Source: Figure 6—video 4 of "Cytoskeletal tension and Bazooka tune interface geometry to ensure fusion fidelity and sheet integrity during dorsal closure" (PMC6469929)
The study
The authors film living Drosophila embryos during dorsal closure, when the right and left flanks of the segmented epidermis meet and fuse at the dorsal midline, and test how cytoskeletal tension and the polarity protein Bazooka (Par3) affect this.

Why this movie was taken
It shows a perturbed embryo. Bazooka RNAi is driven by engrailed-Gal4 in the posterior compartment of each segment (the "stripes"); the regions between ("interstripes") do not express it. Stripe nuclei carry NLS RFP (magenta). Utrophin GFP, expressed in all cells, reports actin; it appears to be the dark signal on a light background (colour assignment inferred from the frames). Single panel, confocal projection, dorsal view, anterior to the left by the paper's convention. The printed clock runs from 0.0 to 41.7 min. Scale bar 20 µm. Yellow arrowheads were added by the authors to point at fusing interfaces.

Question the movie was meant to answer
When Bazooka is reduced in the stripes, how do the two flanks meet, and how do the actin signal, cell interfaces and stripes behave along the line of contact?

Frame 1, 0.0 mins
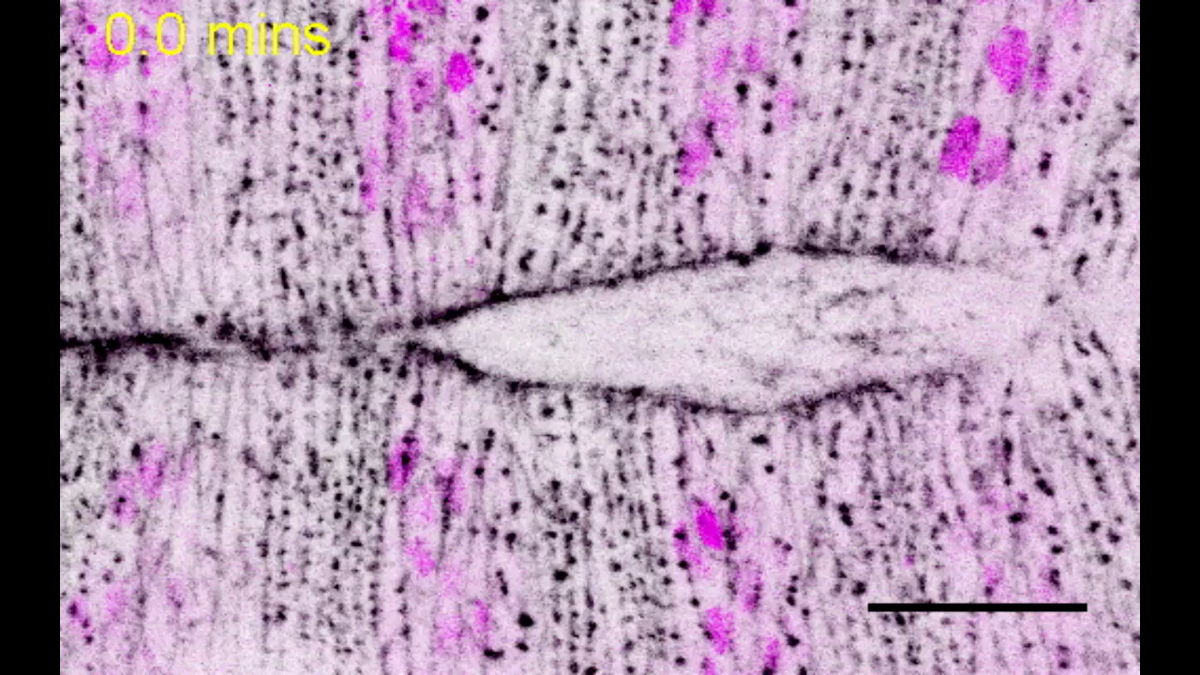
Dorsal closure is nearly complete here: two epidermal flanks are converging over the last of the amnioserosa, the transient tissue that fills the eye-shaped opening and carries only a sparse actin meshwork in this plane. In normal closure, amnioserosa contraction and an actomyosin cable along the epidermal leading edge bring the flanks together. Filopodia and lamellipodia of the leading cells then help each segment find its counterpart, and the flanks zip from the corners (canthi). Bazooka/Par3 is a polarity scaffold that helps organise junctions and, in other work, is linked to the actin machinery of the leading edge.

Knocking it down only in the engrailed stripes, marked by NLS RFP nuclei, leaves the interstripes as an internal comparison. Stripes on the two flanks already lie roughly opposite each other.

Utrophin GFP marks a dense, somewhat clumpy actin band along both free edges, running through stripe and interstripe alike, so reduced Bazooka has not abolished the cable. The epidermal cells behind it are drawn out toward the midline. The anterior canthus sits at a stripe, and anterior to it the flanks already meet along an actin-rich seam, which suggests the new contact has not yet matured into ordinary junctions. The posterior corner is too faint to judge.

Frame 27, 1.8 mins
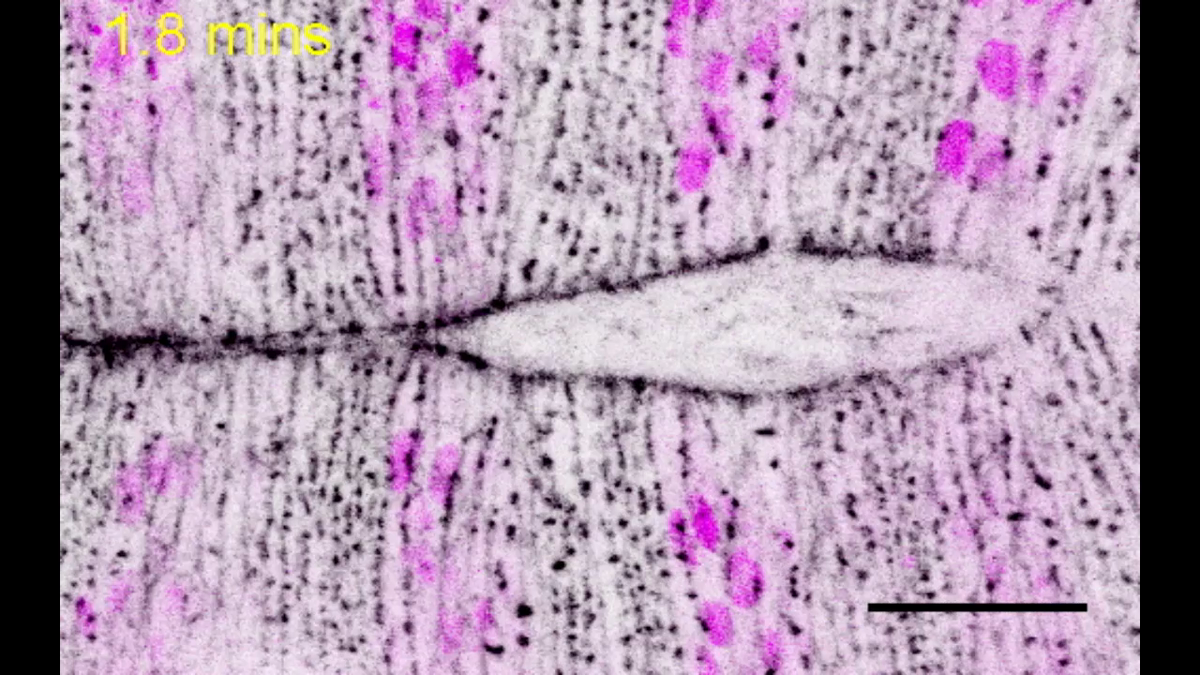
The flanks are still closing, by two routes. At the anterior corner they have zipped about 2-3 µm further posteriorly within the Bazooka-depleted stripe there, so the knockdown has not blocked initial contact. Just anterior to it, two closely spaced actin lines now converge, probably the two former leading edges lying side by side before their contacts mature.

The opening has also narrowed by about 1.5 µm at its widest, mostly because one leading edge advanced. Its angular bend has flattened into a smoother arc, as expected if the actin cable is under tension, although amnioserosa contraction could do the same. The amnioserosa meshwork is fainter, perhaps because those cells are sinking out of the plane.

On the opposite flank, a thin spot in the actin band, already faintly present at the start, has opened into a break about 2 µm long at the rear border of the next stripe, between two dense beads. This qualifies my earlier view of a cable running evenly through stripes and interstripes: Bazooka loss may weaken it locally, or the cable may part where the two compartments meet, but one gap cannot establish either.

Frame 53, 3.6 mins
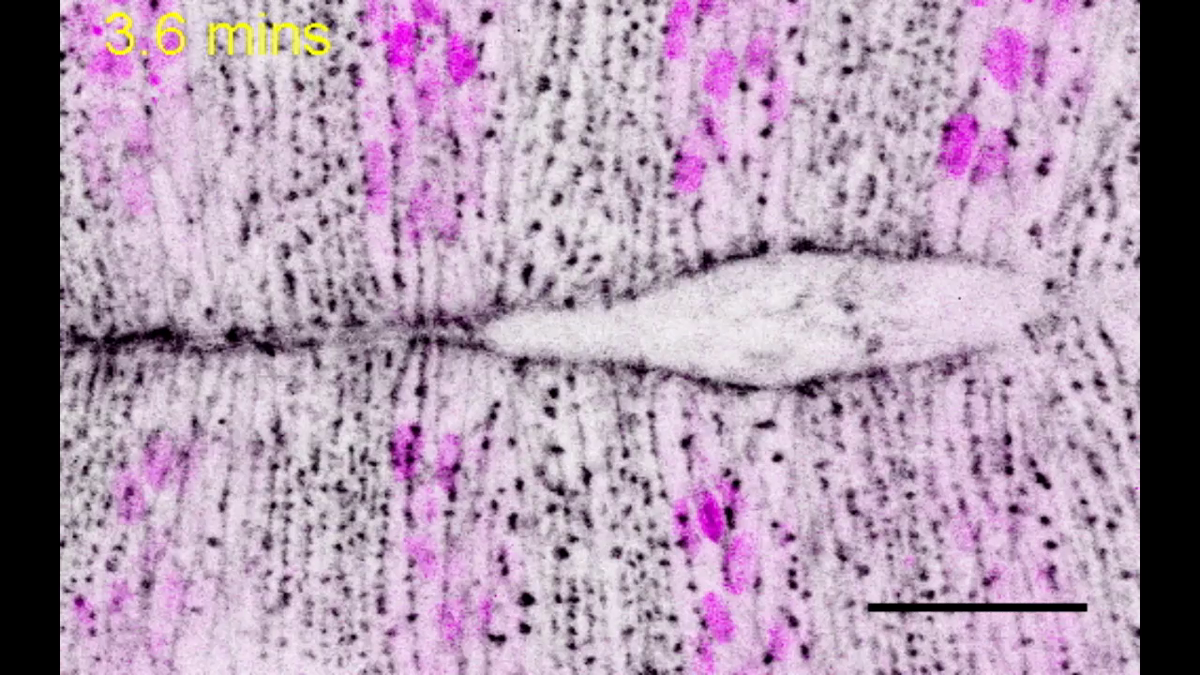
The flanks are now converging fastest over the interstripe just behind the anterior canthus, where Bazooka is not knocked down. The gap there has narrowed steadily by roughly 2 µm, while the widest part, near the next stripe, barely changed. The edges therefore bend inward to a narrow anterior tail instead of following a smooth arc. A taut cable alone would tend to straighten them, so an added local pull is likely: perhaps protrusions bridging the short gap, or contraction of the amnioserosa beneath. Neither is resolved here.

Along this stretch the Utrophin-marked cable fades and frays, especially on one flank, before the edges touch. It may be disassembling or tilting out of the plane.

The canthus has advanced only about 1 µm or less through the depleted stripe, leaving two beaded actin lines about 1 µm apart: the flanks are apposed there, but their contacts have probably not matured.

The break in the cable at the rear of the next stripe has narrowed to about 1 µm but is not yet filled, so a local weakness there remains possible.

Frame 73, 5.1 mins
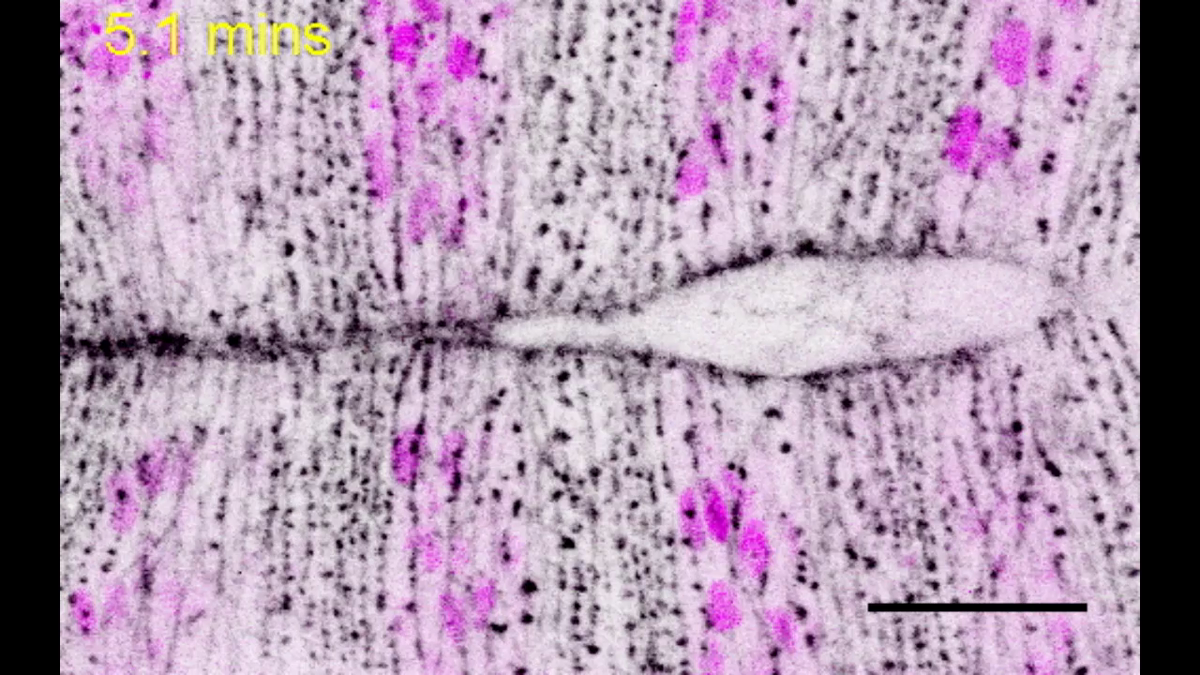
The flanks are still drawing together, but they are hardly zipping. Over the interstripe behind the anterior canthus, the edges have closed steadily from about 4-5 µm apart to roughly 2.5 µm and now run nearly parallel, while the canthus, at the rear of the depleted stripe, has advanced 1 µm at most. The cells here are probably being brought within protrusion range together rather than pair by pair, but no bridging filopodia are resolved. The stalled canthus could reflect slow adhesion in Bazooka-depleted cells, though a brief pause would look the same.

The widest part has now narrowed too, by about 1 µm, mainly through advance of one flank. The amnioserosa meshwork keeps fading, consistent with those cells sinking away. The break in the actin band at the rear of the next stripe is bridged from about 4.5 min, so it was a passing weakness and not a lasting Bazooka-dependent defect in the cable.

Anterior to the canthus, the Utrophin-marked seam in the already joined interstripe has become broader and clumpier. Actin may be reorganising as new junctions form, or more of the contact may lie in the plane; it shows no sign yet of resolving into ordinary cell borders.

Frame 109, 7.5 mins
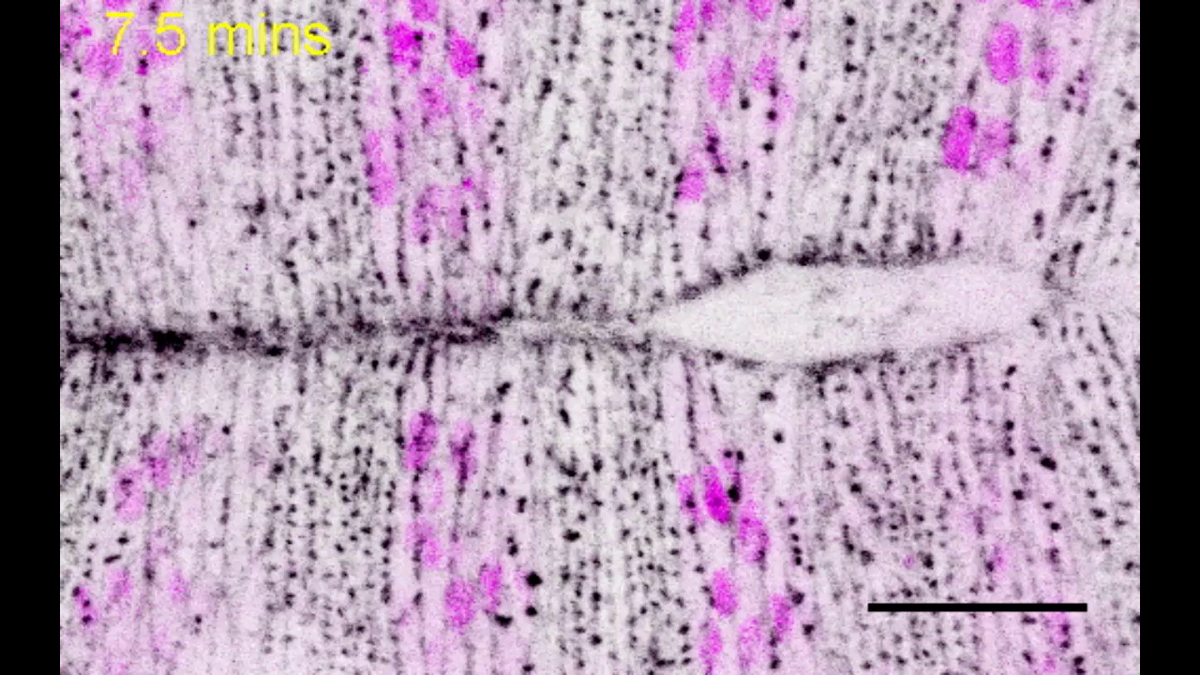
The two flanks have now met along almost the whole interstripe behind the old canthus. The opening's anterior tip has jumped about 13-14 µm, to the front of the next Bazooka-depleted stripe, much faster than earlier zipping. The slit thinned along its length and filled with faint, frayed Utrophin signal rather than closing steadily from the old corner. That fits many opposing cells making contact at nearly the same time, probably through interdigitating protrusions, though individual filopodia are not resolved. The canthus stall was therefore brief, which weakens slow adhesion in the depleted stripe as its cause.

Apposition is not yet fusion: the new interstripe contact is a hazy, low-actin zone, whereas the depleted stripe just anterior keeps a dense, clumpy seam. This difference could reflect Bazooka loss, but the older interstripe seam further anterior is equally dense, so age or depth of contact may explain it.

The remaining opening narrowed by about 2 µm at its widest, still bounded by actin-rich edges.

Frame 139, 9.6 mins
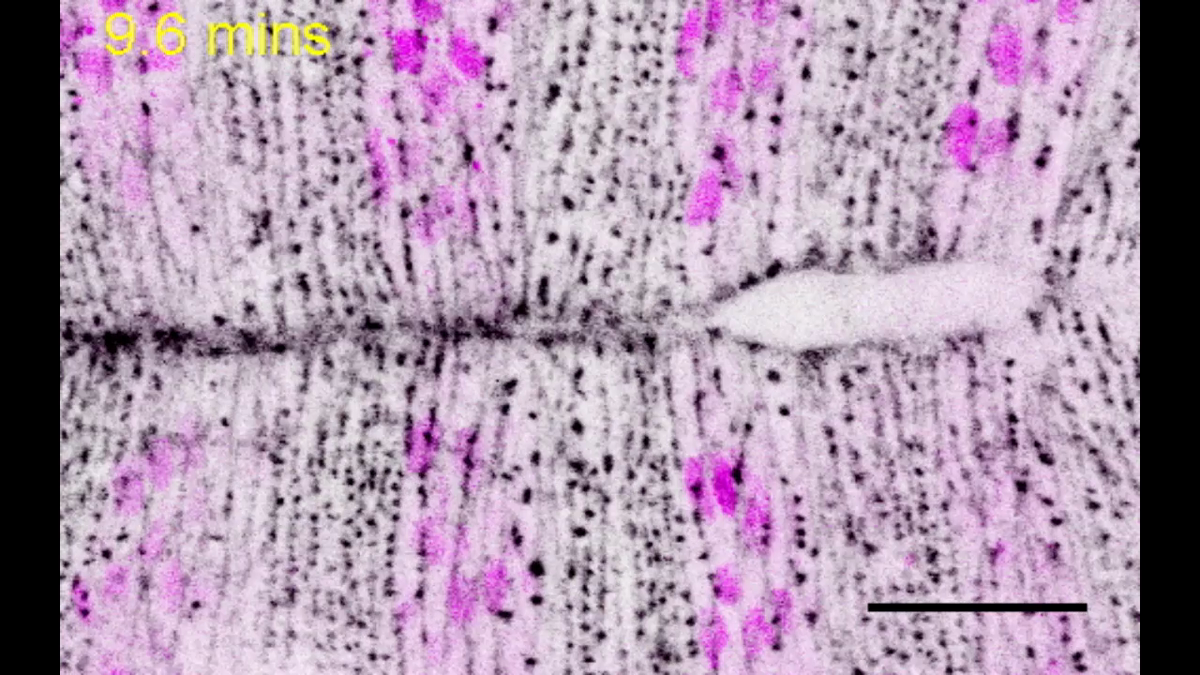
The flanks have now zipped into the next Bazooka-depleted stripe. The anterior canthus advanced about 6 µm, mostly in one step near 8.4-9.0 min and then more slowly, so depletion has not prevented first contact here either. The posterior end hardly moved, and the opening narrowed by about 2 µm at its widest, mainly through advance of one flank. The amnioserosa is almost blank in this plane, consistent with its cells sinking or being covered.

Along the interstripe joined earlier, Utrophin-marked actin has thickened from a hazy, pale contact into two clumpy rows with a paler strip between them. The apposed cells are probably rebuilding cortical actin at the new contact, though a shift in tissue depth could contribute. The newest contact, inside the depleted stripe, is itself pale and frayed, as the interstripe was when fresh. This favours contact age over Bazooka loss as the reason for the seam difference I noted earlier. No clear cell-cell interfaces cross the seam yet.

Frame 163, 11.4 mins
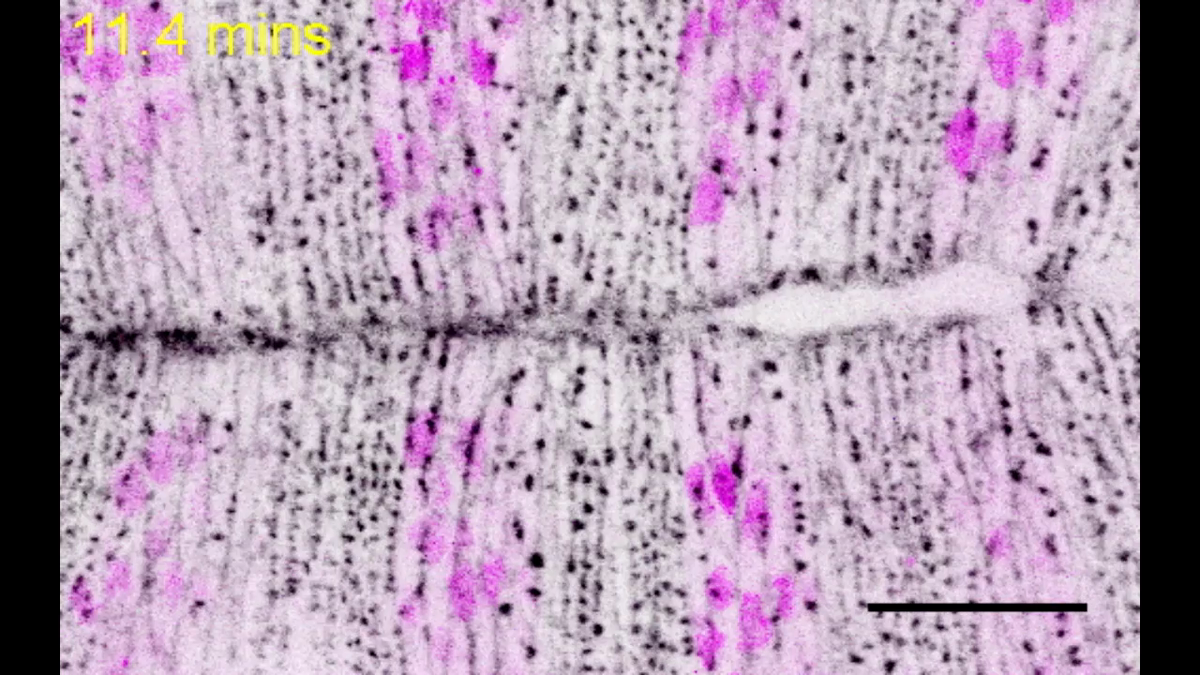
The flanks are now closing mainly by drawing together across the interstripe, with little zipping. The gap there has narrowed from about 6 µm to 3.5 µm, with both edges advancing, while the anterior canthus moved only 1-2 µm through the Bazooka-depleted stripe and the posterior end came forward by about 1 µm. As with the previous interstripe, the edges now run close and nearly parallel, which probably sets up contact along many cells at once, though no bridging protrusions are resolved.

Utrophin still marks both interstripe edges, with clumps on one flank probably sitting near cell-cell borders. At the posterior stripe, that same flank has a much fainter edge than its interstripe. Bazooka loss could explain this, but the opposite flank keeps actin there, and tissue curving out of focus is as likely.

Behind the canthus, the recently joined depleted cells have a slightly darker but still frayed seam, so cortical actin may be starting to rebuild. No ordinary cell borders are clear across the midline yet.

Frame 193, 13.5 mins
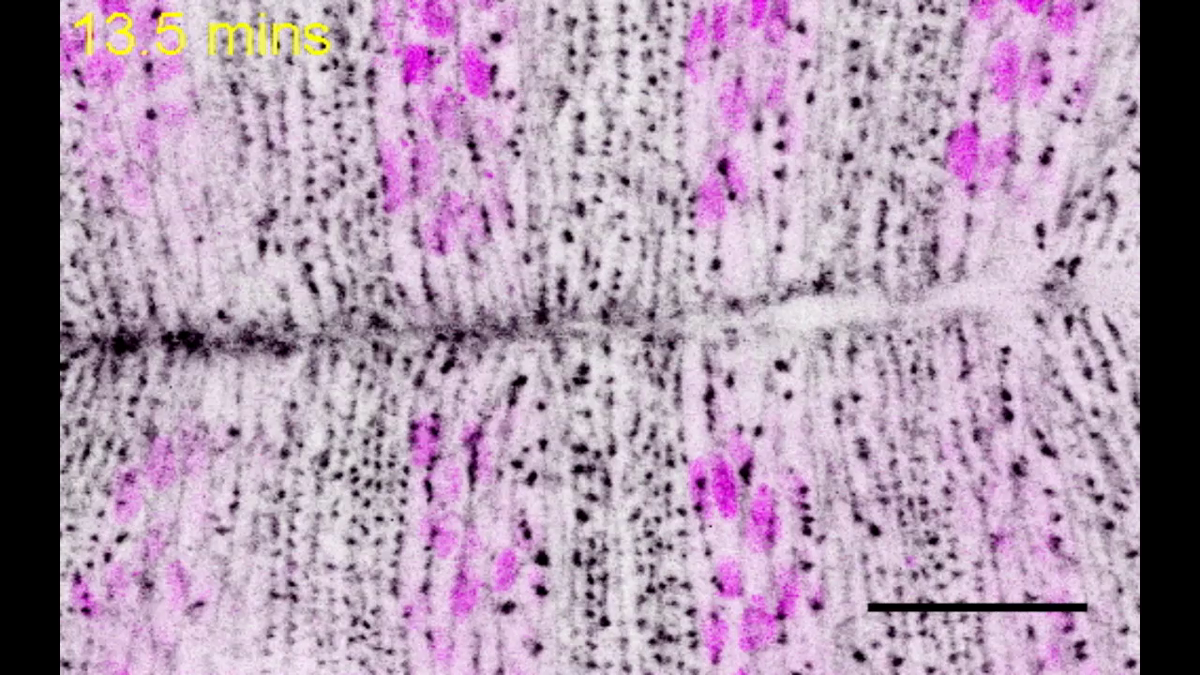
The remaining gap is now closing by several routes at once. The anterior canthus advanced about 4 µm to the rear of the Bazooka-depleted stripe, mostly in one step near 12.0-12.3 min, while the interstripe edges drew about 2 µm closer. Further back in the interstripe the edges pinch together: hazy Utrophin signal now separates a clear anterior pocket from a thin, pale posterior slit. This is probably a first bridge made ahead of the canthus by protrusions, but tissue tilting or overlying in projection could look similar.

The actin edge of one flank fades and frays as the gap closes, again suggesting that the cable disassembles or leaves the plane around first contact.

The depleted cells joined since about 9 min still have a pale, frayed seam, so the recovery I suggested has not progressed. The previous interstripe rebuilt dense actin within about two minutes, so contact age alone now looks less sufficient; slower recovery without Bazooka is possible, although the more anterior depleted stripe keeps a dense seam.

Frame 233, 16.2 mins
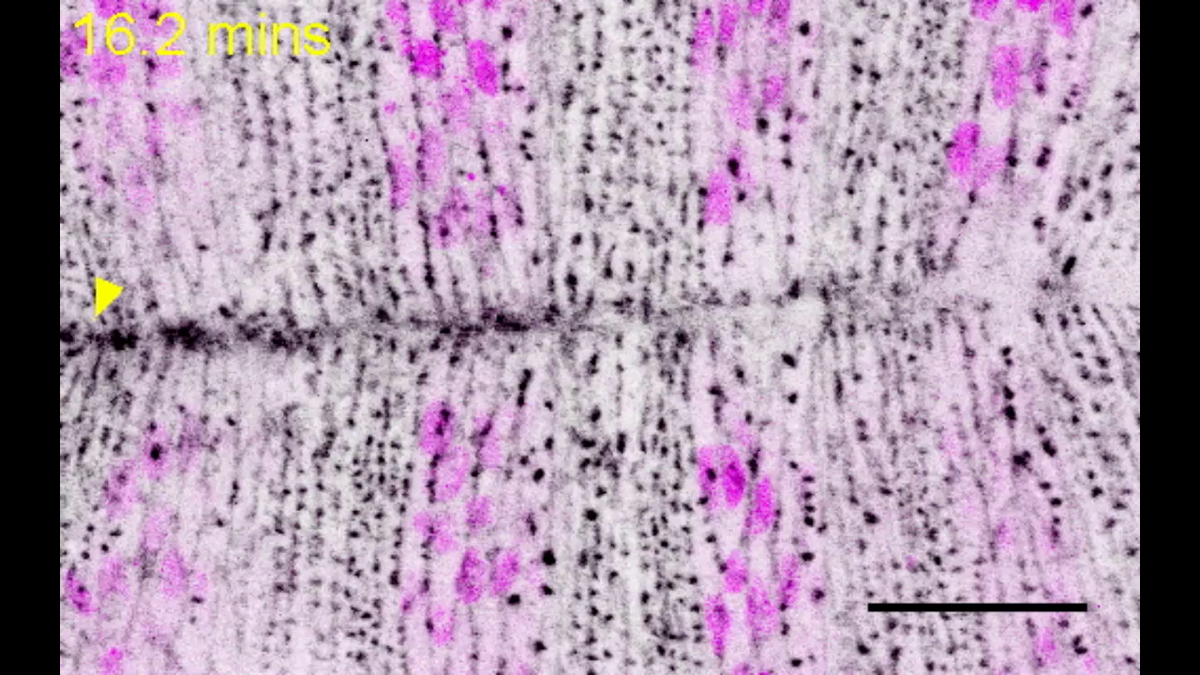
The flanks have now met along most of the last interstripe, so the amnioserosa shows only as a small residual pocket at the rear of the Bazooka-depleted stripe. That pocket shrank from about 12 to 5 µm, largely because its posterior end filled forward with Utrophin haze while its anterior end barely moved. This strengthens the idea of a contact made ahead of the canthus, probably by protrusions, that then spread as neighbouring cells met. Slow adhesion in the depleted cells could explain the lag, but the pocket's original width is an equally good reason.

Further anterior, the interstripe seam has thinned into two beaded rows around a paler strip, while the neighbouring depleted stripe's seam became denser. Seam actin therefore does not simply recover, which weakens my suggestion of slower recovery without Bazooka.

From 15.9 min the authors' arrowhead marks a fusing interface at the most anterior depleted stripe. The actin band there is breaking into clumps, perhaps the start of remodelling. In the authors' unperturbed embryos the fused midline becomes a fine zigzag junction on which interlocked cells of the two flanks end; nothing like that is resolved here.

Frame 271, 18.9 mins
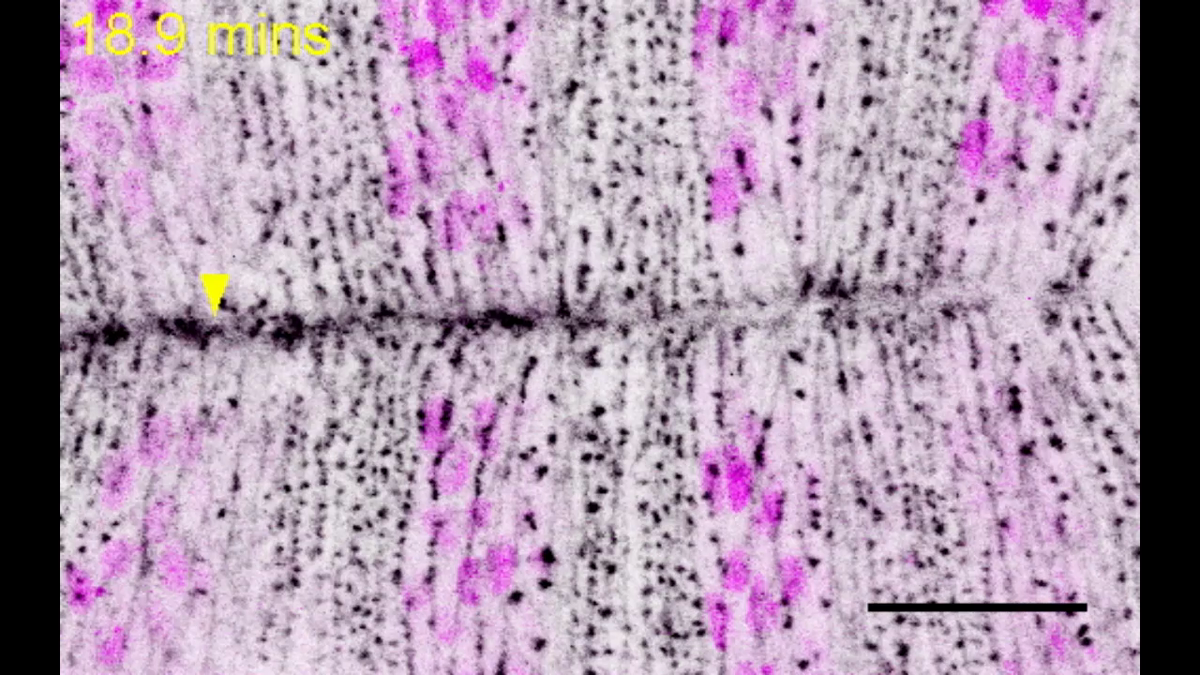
The two flanks have now closed off the residual amnioserosa pocket, so first contact runs unbroken back through the last interstripe. The pocket filled with Utrophin haze by about 17.4 min, so the Bazooka-depleted cells there met only slightly later than their neighbours. Just behind it, a small actin bead on one flank has grown into a dense cluster several micrometres wide, probably cortical actin gathering where contact was made early. The midline at the posterior stripe is still pale.

Anteriorly, the older seam is remodelling. The authors' marked fusion sites step about 10 µm posteriorly, from the most anterior depleted stripe to its rear border, suggesting that interfaces remodel in sequence, some way behind first contact. Actin clumps there stay in place and become more compact, with paler gaps between them, as expected if a continuous edge cable is being divided among new junctions. No fine interlocking junction between the flanks is resolved, so fusion itself rests largely on those markers.

